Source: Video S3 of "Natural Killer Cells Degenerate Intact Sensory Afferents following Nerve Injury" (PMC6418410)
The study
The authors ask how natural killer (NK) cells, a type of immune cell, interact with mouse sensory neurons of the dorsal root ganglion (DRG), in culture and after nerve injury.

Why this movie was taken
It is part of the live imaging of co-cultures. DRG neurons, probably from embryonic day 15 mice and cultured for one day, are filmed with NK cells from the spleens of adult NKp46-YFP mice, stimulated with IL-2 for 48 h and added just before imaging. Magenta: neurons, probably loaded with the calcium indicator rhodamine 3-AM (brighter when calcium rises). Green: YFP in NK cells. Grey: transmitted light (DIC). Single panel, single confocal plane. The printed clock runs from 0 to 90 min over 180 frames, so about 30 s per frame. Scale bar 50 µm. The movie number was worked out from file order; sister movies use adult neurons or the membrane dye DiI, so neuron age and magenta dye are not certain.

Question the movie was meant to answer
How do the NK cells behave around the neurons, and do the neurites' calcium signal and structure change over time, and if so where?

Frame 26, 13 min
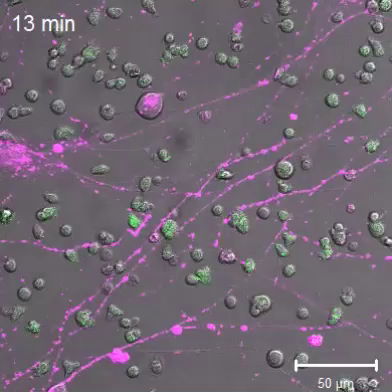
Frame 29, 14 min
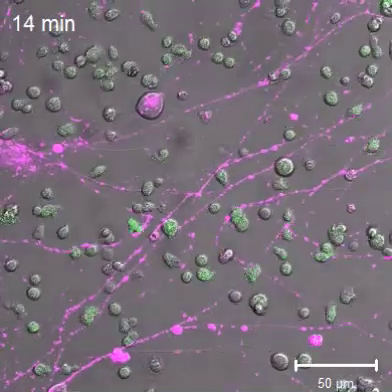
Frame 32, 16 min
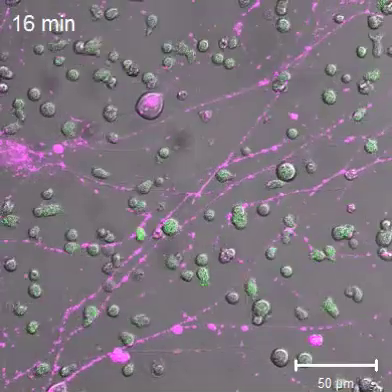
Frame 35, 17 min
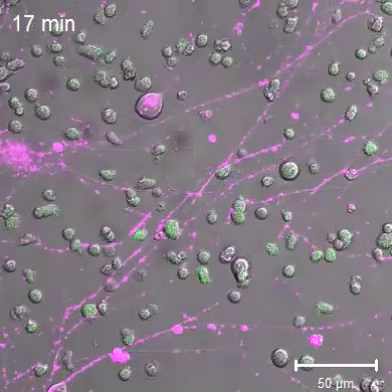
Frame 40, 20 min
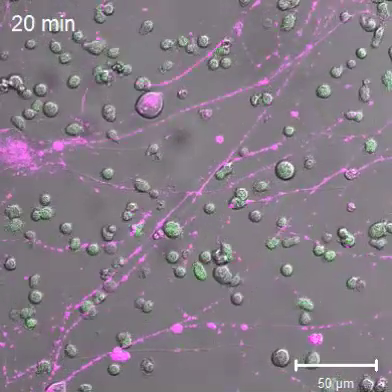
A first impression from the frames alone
A neurite visible in transmitted light repeatedly gains and loses dye, once against the field-wide trend. Seen: parts of this process show as a fine line without dye. Dye fills it at about 13-16 min, is mostly lost at 34-50 min while the line remains visible, and returns as beads along the same course at about 51-62 min. The second return overlaps minutes when neuronal dye and NK-cell YFP fell across the dish (53-56 min). It fades again by about 66-69 min and returns from about 77 min, but that last rise is shared with the field. Inference: because the process itself stays visible, this is better evidence for slow, reversible calcium or dye redistribution than processes seen only by dye. It also shows that loss of dye is not loss of the axon.

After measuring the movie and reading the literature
Nerve fibre's dye cycle mostly exaggerated by video
One thin nerve fibre probably loses and regains some dye while staying visible in plain light, but the cycle is clear in video colour and weak in brightness, and several of its switch times are set by the video file refreshing its colour every 25 frames.

Tests against the claim come first. If the neurite truly emptied and refilled, brightness should follow colour. On cell-free stretches, 67 of 88 columns dip and recover in colour, but only 17 of 88 do in luma: 1/26 proximal, 6/26 middle, 10/36 distal. All four movies refresh colour every 25 frames, and the distal loss (50-51), return (100-101) and late rise (150-151) sit on refreshes (permutation p = 5e-5). If dye loss is not loss of focus, the DIC shadow should hold; distally it halves, 7.8 to 3.6, and stays low when dye returns. The first fill, at 11-12 min, comes as the picture sharpens. The dip at 66-69 min is partly behind a passing cell.

What survives is narrower: the middle 16 µm of one neurite. There colour goes 19.6, 4.9, 17.1 and luma 10.6, 6.3, 11.4 across frames 13-40, 58-95 and 101-125, while the dark DIC edge is 4.6, 4.9, 3.6. Using only freshly coded frames gives the same pattern, and widening the band to ±6 px changes little, so neither held colour nor tracing error makes it. One bead brightens in luma at frames 99-100, before the refresh. The return occurs while dye area in the field shrinks and after normalising to a fixed cluster. Continuity of the line is visible by eye apart from gaps under cells.

The cause is untested. The neurite swings sideways by 6-8 µm and a distal bead slides along it; redistribution, height and calcium cannot be separated with one dye in one plane. A calcium-insensitive label, z-stack or uncompressed original is needed. In the field, 10 of 160 dye-bearing tiles dip and return and 58 lose dye for good, so loss is the commoner outcome.

The adult calcium movie gives one clear process visible in DIC without dye that fills at frames 121-122, off any refresh, then beads and breaks. The paper shows this in Figure 1C, with this embryonic field at 0 and 12 min, and counts calcium events for 15 min. Figures 2, 3 and S1 add no live calcium. Reversible calcium change in immune-attacked axons is described in a Guillain-Barré model (PMC7614209).

Verdict: probably a small real cycle in one stretch, n = 1, with its timing and extent exaggerated by the video. The line outlasting its dye fits 'dye loss is not axon loss', but one neurite cannot establish it.

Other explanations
1. Video compression. As sole cause about 15%; as cause of the abrupt 25-, 50- and 75-min steps about 90%. Against it as sole cause: middle dip present in freshly coded frame 76 in luma and colour.
2. Focus or height change. Main cause about 20%. For: first fill coincides with sharpening; distal dark edge falls 7.8 to 3.6. Against: distal edge does not recover with dye; middle edge stays 4.6 to 4.9 during loss; dye-DIC correlations -0.15, -0.34, 0.28.
3. Bead sliding and slack redistributing dye. Main cause about 15%. Shown for one distal bead and the 6-8 µm sideways shift.
4. Bleaching or leak. The round soma falls 83 to 26; explains decline, not return.
5. NK contact. A cell sits on the line at x about 133 through frames 60-110 with a bright bead beside it; contacts are near-continuous, so untestable here.

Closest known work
PMC6418410 (source, opened): same field and dye; calcium events and fragmentation, first 15 min. Left over: what one neurite does from 15 to 90 min.
PMC7614209 (opened, passages), nearest outside: intra-axonal calcium under antibody/complement attack; some axons regain morphology by 60 min with lower calcium; cites a metastable calcium state that recovers or ends in destruction. Same: reversible change in immune-attacked axons over tens of minutes. Differs: motor axons, genetic reporter, complement rather than NK cells.
PMC8612704 (opened, passages): calcium influx before loss of mouse sensory axons; injury/SARM1, hours; no repeated return in passages read.
PMC12853809 (opened, passages): NKG2D ligands on neurites; no neurite calcium cycle in passages returned.
Abstracts only: PMC5583981, PMC8973397, PMC6399429.
Left as new: at most one NK-exposed neurite with partial dye recovery, cause unknown.

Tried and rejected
Reference boxes on soma and bright bodies in a check (and the soma box) were misplaced; replaced in a check. Green-channel texture dropped as a DIC measure because dye beads leak into it. My earlier statement that the distal DIC edge 'keeps most of its contrast' (bin averages 6.9 to 5.2-6.0) is withdrawn: on matched cell-free columns it halves. Keyframes could not be read from the file (PNGs only); the 25-frame period is inferred from pixels. Off-path bands were noisy because of cells and neighbours, so they are not a clean null. No repeated frames. Searches: checks.

